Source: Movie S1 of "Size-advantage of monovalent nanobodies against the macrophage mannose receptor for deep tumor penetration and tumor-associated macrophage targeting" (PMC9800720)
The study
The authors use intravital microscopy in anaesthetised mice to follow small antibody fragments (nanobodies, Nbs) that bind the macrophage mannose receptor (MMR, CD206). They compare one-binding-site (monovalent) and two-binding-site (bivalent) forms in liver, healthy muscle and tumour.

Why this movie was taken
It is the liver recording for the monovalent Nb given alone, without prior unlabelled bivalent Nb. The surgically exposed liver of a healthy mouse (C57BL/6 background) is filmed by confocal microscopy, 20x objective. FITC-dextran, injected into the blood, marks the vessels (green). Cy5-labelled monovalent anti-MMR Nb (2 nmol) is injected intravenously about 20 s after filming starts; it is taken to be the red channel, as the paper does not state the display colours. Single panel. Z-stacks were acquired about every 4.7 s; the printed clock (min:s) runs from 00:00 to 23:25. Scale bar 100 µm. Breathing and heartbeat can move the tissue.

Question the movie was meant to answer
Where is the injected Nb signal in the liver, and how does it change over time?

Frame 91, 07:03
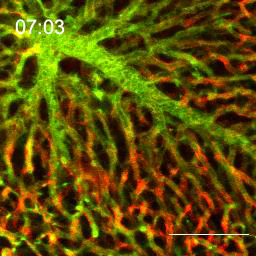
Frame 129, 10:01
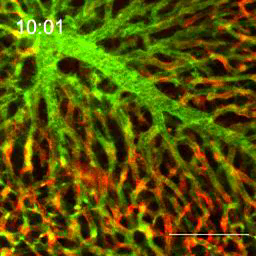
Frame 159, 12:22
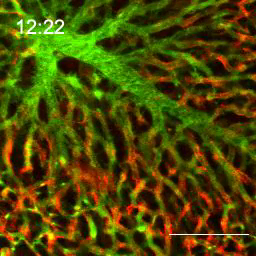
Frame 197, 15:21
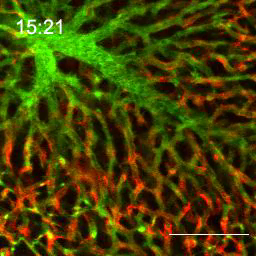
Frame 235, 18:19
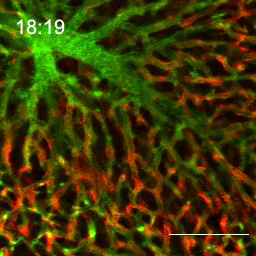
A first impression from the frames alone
Retained Nb is graded along the inferred flow path. Seen: sinusoid ends near the trunk become dextran-dominated while the same segments farther out keep Nb to the end. The notes report no comparable gradient after blocking, which favours a property of blockable retention. Inference: upstream endothelium may capture first, or MMR uptake may be zoned. Larger plasma-filled lumens near the trunk still contribute to ratios, and only one unblocked recording is available.

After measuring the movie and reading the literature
Liver sinusoids near the outflow vein retain less nanobody
In one mouse per condition, antibody fragments against the mannose receptor were held mainly in liver sinusoids away from the draining vein and little right beside it; this fits a published account of where the receptor sits, but the cause was not tested.

What limits this comes first: one mouse per condition, no receptor stain in the field, no controlled dose series. The cause of the gradient is therefore untested here.

The gradient itself is real. At 23 min in S1, red in FITC-defined sinusoids rises from 63 beside the trunk to about 100 at 120-160 µm; after subtracting the plasma share, retained signal runs 27, 37, 49, 70, 65, 53, a rise and then a fall. In 66 of 69 mid-distance blocks retained signal exceeds the median near the trunk, and in 63 of 69 for raw red. Matching for vessel width and FITC keeps the shape. A flat pre-injection ratio and presence before the 12 min focus step argue against bleed-through and refocusing. One of three sectors, upper right, shows no trend.

It repeats in the only other unblocked liver movie, with bivalent Nb (67 of 72 blocks). After blocking, amplitude drops about 5-fold and raw red has no trend (37 of 66), but the small remainder keeps a similar relative shape (62 of 66). So retention is blockable, as the first reader said, yet the shape alone does not separate receptor from geometry or incomplete block.

The trunk is probably a central vein. S2 and S3 fill from the far ends inward (40 vs 19 and 21 vs 5 segments), and S3 shows a separate inflow hub. In S1 the segment test was null; one sinusoid and the late-filling wide end of the trunk support the same direction.

I favour zoned MMR retention on LSEC at about 50%. A review lists CD206 on midlobular LSEC, the S1 profile peaks there, and outflow plasma stays Nb-rich at 7 min. Geometry and supply-limited capture hold about 20% each. Supplementary Figure 5D, at 32 nmol bivalent Nb, looks more even than Figure 1C, which supply limitation would predict, although format, dye, route and display differ. The bivalent profile is flatter beyond 35 µm, which it would not predict, again from one field. A timing argument I first used failed in S2 and S3 and is withdrawn.

The source paper pictures the pattern without measuring it: Figure 1C has a Nb-dark patch at a CD31-bright vein, and Figure 2A shows these fields while its plots average all vessels. This is a live, measured example of a known kind of zonation, of modest interest. The possible difference between Nb formats is the only part I did not find in print, and it rests on one field each.

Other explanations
1) Geometry (more plasma, less wall per voxel near the trunk): about 20% as the main cause, and probably a contributor within 35 µm. For: wider, brighter lumens there; the same relative shape in blocked S3. Against: S1 raw red rises (63 of 69 blocks) whereas S3 raw red does not (37 of 66); the matched slope remains. True endothelial area per voxel was not measured.
2) Supply-limited capture by upstream LSEC: about 20%. For: retained Nb lies upstream; Supplementary Figure 5D (32 nmol bivalent, i.p.) looks more even than Figure 1C, as dose-flattening would predict, though Nb format, dye, route, time and display all differ and small dark areas remain. S2's flatter outer profile (90-160 over 35-60 µm ratio 1.21, CI 1.01-1.45, against 1.85, CI 1.47-2.44 in S1) argues against, since higher avidity should steepen depletion, but it is one field each. Nb-rich effluent also argues against.
3) Optical, display or registration artefact: about 5%. Flat baseline ratio and the blocked control argue against.
4) Trunk is a portal branch in S1: about 5%. For: trunk filled (1.0) before the distal mesh (0.35-0.47) in frame 8, and the null segment test. Against: wide end fills last; S2/S3 anatomy.

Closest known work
Nearest opened: PMC7982081, a review stating that midlobular LSEC express CD206, STAB1/2 and LYVE-1 and act as scavengers. Same: zone and receptor. Differs: expression, not retention of an injected binder.
PMC8511684 (opened): LYVE1 as mid-zonal and Emcn as pericentral LSEC marker; no zoned CD206 in the passages seen.
PMC7396565 (opened): cites Asumendi et al. 1996, titled for sinusoidal endothelium heterogeneity in mannose receptor activity; that paper was not read, and which zone was higher is unverified.
PMC9800720 (source, opened): LSEC binding, blocking, Figure 1C picture.
PMC12120767, PMC13499805 (opened): no match for CD206/Mrc1.
Left as new: a distance-resolved live measurement with a blocking control, one field per condition.

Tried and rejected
A check distances (scale bar mis-sized) and S2 values from checks (drift capped at 10 px; true drift about 15 px) were discarded; a check replaces them. Segment fill slopes worked in S2 and S3 but were null in S1; by frame 9 S3 was also uninformative, 18 vs 21. The argument that mid-lobule keeps gaining signal was tested in S2 and S3 and withdrawn. A statement that the gradient vanishes after blocking was narrowed: amplitude falls, relative shape remains. Searches ran out.

